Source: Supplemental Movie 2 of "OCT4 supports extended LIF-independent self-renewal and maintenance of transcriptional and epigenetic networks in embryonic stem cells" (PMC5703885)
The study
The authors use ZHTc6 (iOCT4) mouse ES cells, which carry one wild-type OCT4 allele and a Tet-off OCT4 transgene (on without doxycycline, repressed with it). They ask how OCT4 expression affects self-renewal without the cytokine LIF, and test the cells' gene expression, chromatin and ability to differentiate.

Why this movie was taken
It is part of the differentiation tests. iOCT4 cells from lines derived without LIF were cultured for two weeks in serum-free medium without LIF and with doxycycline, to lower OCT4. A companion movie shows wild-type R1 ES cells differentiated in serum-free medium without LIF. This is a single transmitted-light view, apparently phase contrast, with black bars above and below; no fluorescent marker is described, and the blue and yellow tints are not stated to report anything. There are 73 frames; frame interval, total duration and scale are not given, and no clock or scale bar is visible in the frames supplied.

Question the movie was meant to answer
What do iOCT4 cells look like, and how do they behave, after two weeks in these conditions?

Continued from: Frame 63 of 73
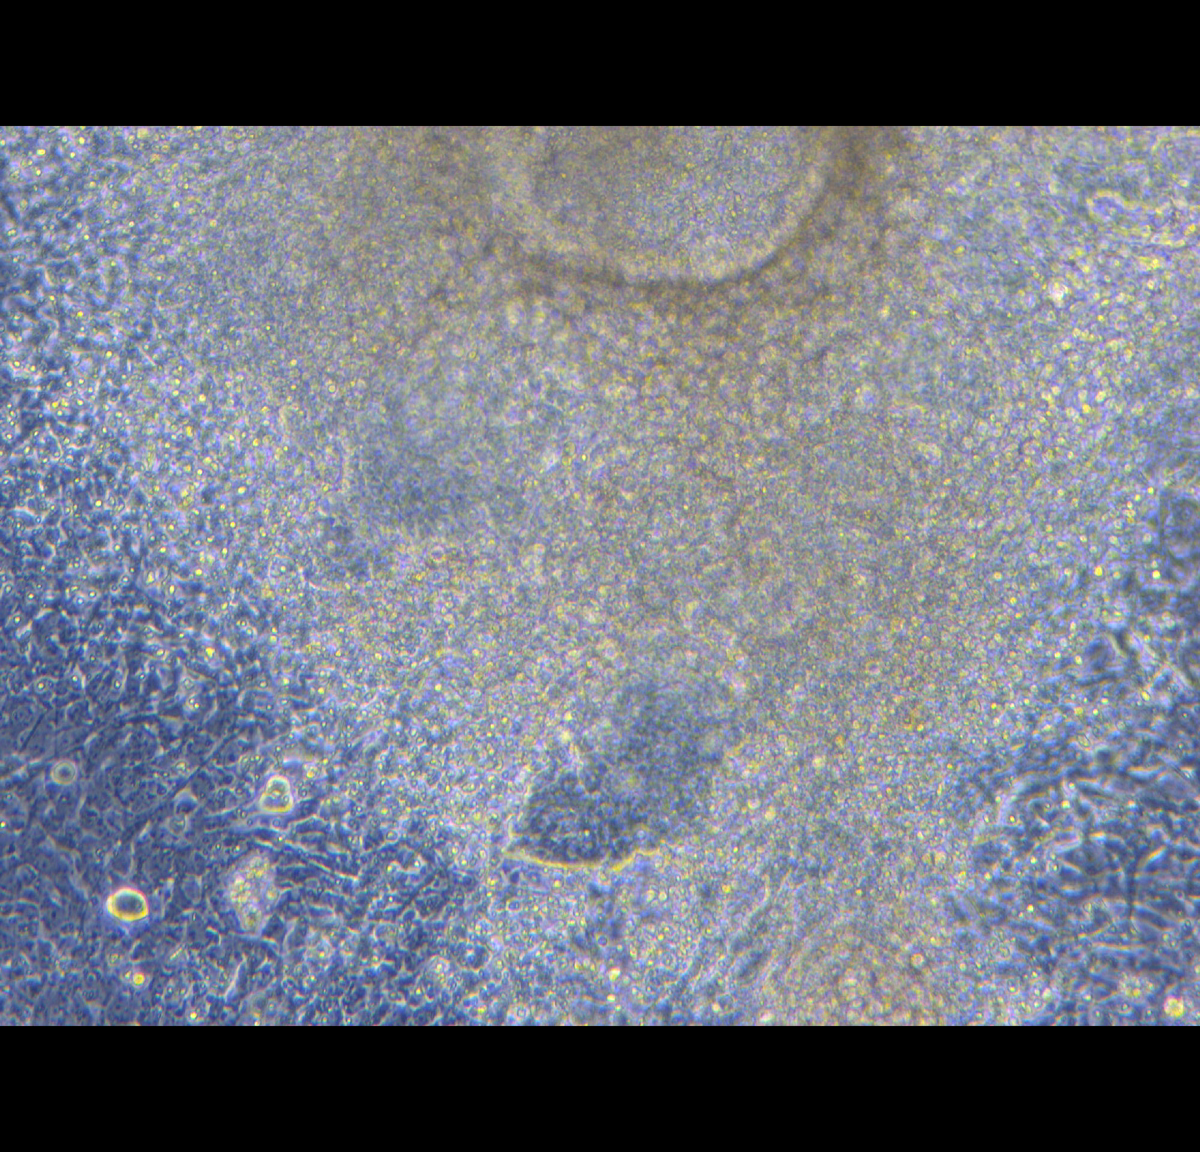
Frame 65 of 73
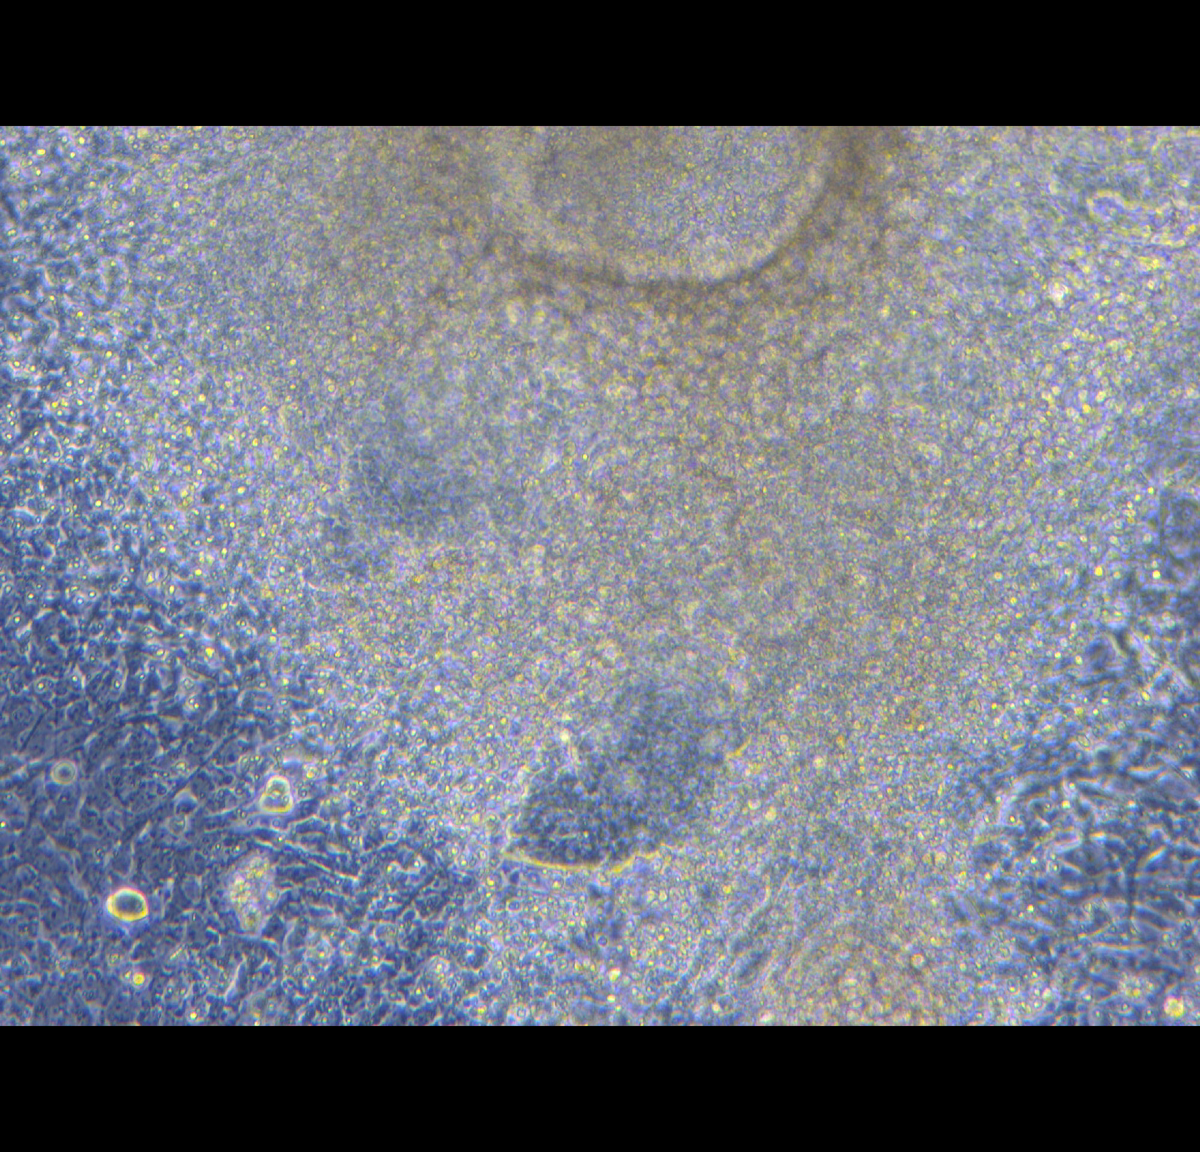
The first area relaxes again, and the early beat at frame 63 ends as quickly as the others. Most of the release is finished by frame 64: the sharp-edged patch has reopened along its lower, outer and deeper edges, and the cells around the darker area have slipped back outward as its fine detail returns. From frame 64 to 65 these cells make only a slight further return. The second area, on the opposite flank of the rounded structure, and the flat marginal cells are at rest.

An uneven trigger therefore still produces a brief pull with no sign of a sustained contraction. If these are cardiomyocytes, SERCA pumps would be returning calcium to the stores and the sodium-calcium exchanger exporting some, while a long refractory period, known from heart muscle, keeps closely spaced beats from fusing. The darker area is a little further from rest one frame after this pull than after most others, which would fit its contraction having come slightly later than the patch's. Prompt release fits cardiac muscle but cannot exclude other muscle, so identity remains an inference.

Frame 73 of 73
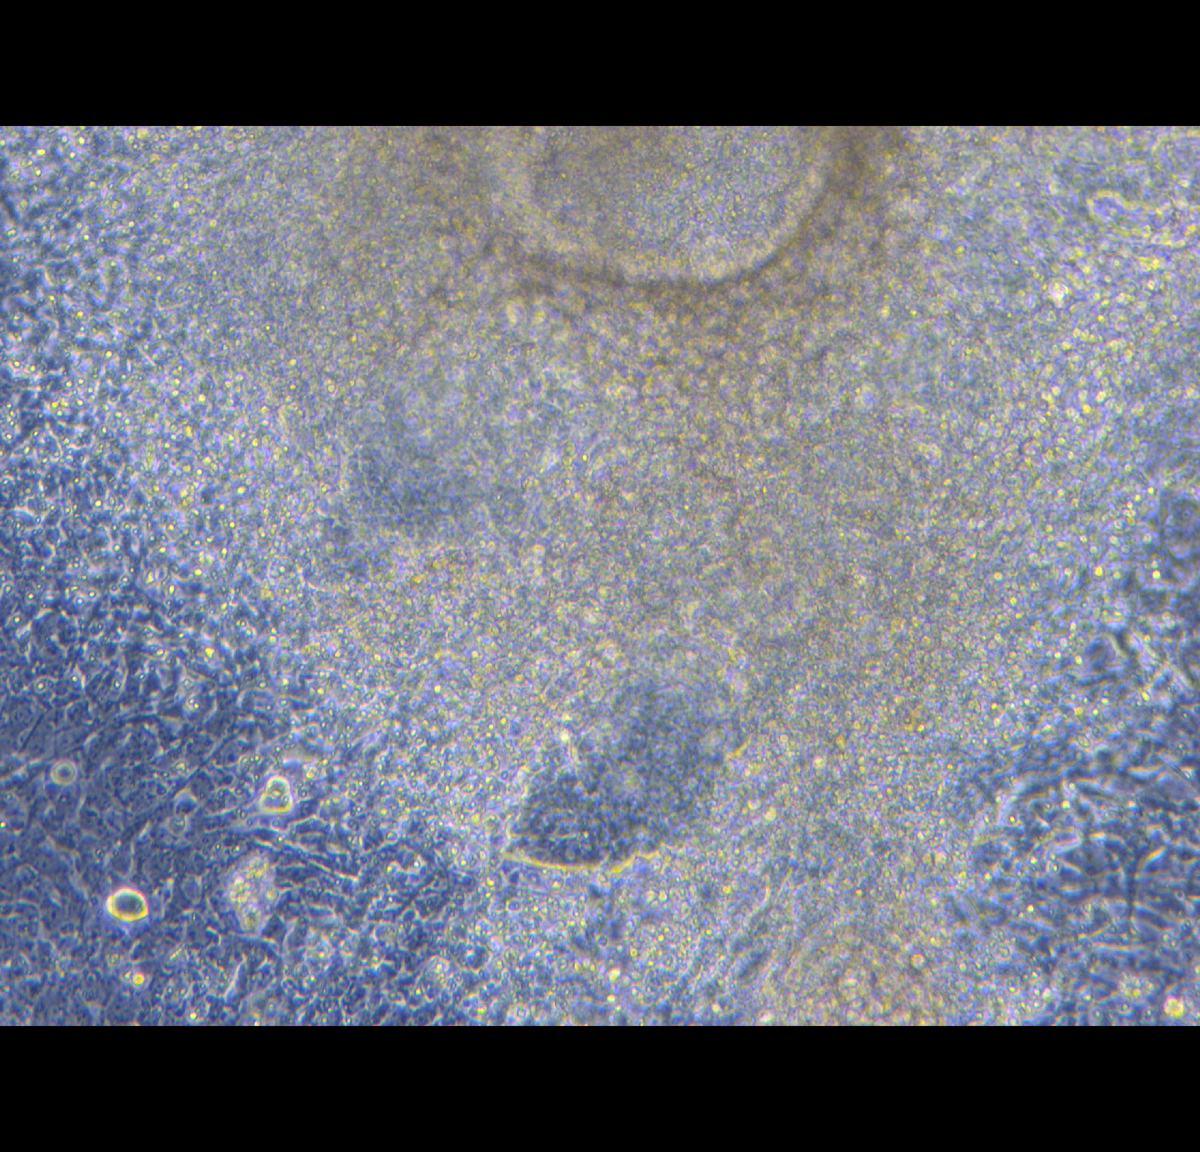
The first area makes an eleventh beat, and the order of its two foci is visible again. All the tissue rests through frame 70. At frame 71 the sharp-edged patch closes inward alone; at frame 72 it has let go and cells on both sides of the darker area converge on it; by frame 73 these have recoiled too. The patch also led by one frame at frames 9 and 10, so the trigger probably starts on the patch's side and spreads through coupled cells to the darker area. The second area, on the opposite flank of the rounded structure, and the flat marginal cells stay still.

The darker area's interval is nine frames, the patch's eight, so a full-length interval again follows a short one, as after frame 44. That would fit early triggers resetting a pacemaker whose cells must depolarise afresh, though two cases are few.

The final shape closely matches frame 65, so no lasting deformation is evident. After two weeks with the OCT4 transgene repressed, these cells have most likely formed spontaneously beating cardiomyocytes within a mixed culture, which would mean they can still exit pluripotency into mesoderm. Troponin or α-actinin staining would be needed to confirm that, and real time to give a beat rate.

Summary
In ES cells, OCT4 helps keep lineage genes off. After two weeks with the transgene repressed and no LIF, these cells form a mixed tissue: flat cells at the margins, a dense multilayer and a probable cyst or dome (frame 1). Two areas of the multilayer contract repeatedly. In the first, cells converge on the darker area at frames 2, 10, 17, 24, 32, 39, 44, 52, 59, 63 and 72, and the sharp-edged patch closes toward its own middle, usually in the same frame but one frame earlier at 9 and 71. The second area, on the opposite flank of the rounded structure, reaches full pull at frames 5, 18, 32, 46 and 61. Each pull is mostly released within one or two frames, then the tissue rests. First-area intervals are usually seven or eight frames, with short ones of five and four and one of nine; second-area intervals are 13 to 15. Probably, pacemaker-like cells trigger calcium release in coupled cardiomyocytes, actin and myosin shorten, and elastic surroundings restore the shape as calcium is cleared. No lasting deformation is evident.

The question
The movie answers this partly. It clearly shows a varied, layered tissue rather than compact ES colonies (frame 1), and two areas that pull and release on different schedules (17–18, 24–25, 32–33, 46–48, 61–62) while flat marginal cells stay still. Spontaneously beating cardiomyocytes are the best explanation, so these cells most likely can differentiate into mesoderm. The companion movie of wild-type R1 cells also shows neighbouring patches beating on separate, somewhat uneven schedules, the largest every six to nine frames, so the behaviour is similar in kind. One field each, with no frame interval, cannot compare rate or efficiency. The movie does not prove cardiac identity, measure OCT4, show that lowering it caused differentiation, or give a beat rate or the fraction of cells that contract. In other work, one-allele cells, including ZHTc6 in doxycycline, differentiated more slowly after LIF withdrawal (PMC3650585), so reduced dose alone need not drive the change.

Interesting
1. The two areas keep different time. The second runs at about half the pace, its order relative to the first changes (17–18 against 31–32), and the early beat at frame 44 did not shift it. They probably have separate pacemakers and weak electrical coupling, since connected clusters can synchronise (PMC8178324). Confidence is high for separate movement, moderate for separate pacemakers. Calcium or voltage imaging across both, with pacing of one, would test this.

2. The patch contracts before the darker area at 9–10 and 71–72, and its edges close inward. It is probably active muscle near the trigger site, with stretched tissue between the foci. Confidence is moderate, from two separable beats. Faster imaging would measure the delay and direction, and troponin or α-actinin staining would map the muscle.

3. The first area beats unevenly, and full-length intervals follow the short ones before frames 44 and 63. Early triggers may reset an immature pacemaker. Confidence is high for unevenness in frames and low for resetting, with only two cases. Timestamped recording with paced early stimuli would test it. The near flank of the rounded structure is tugged slightly in these beats, so it is attached to the muscle and not isolated from it; its lineage is unknown.

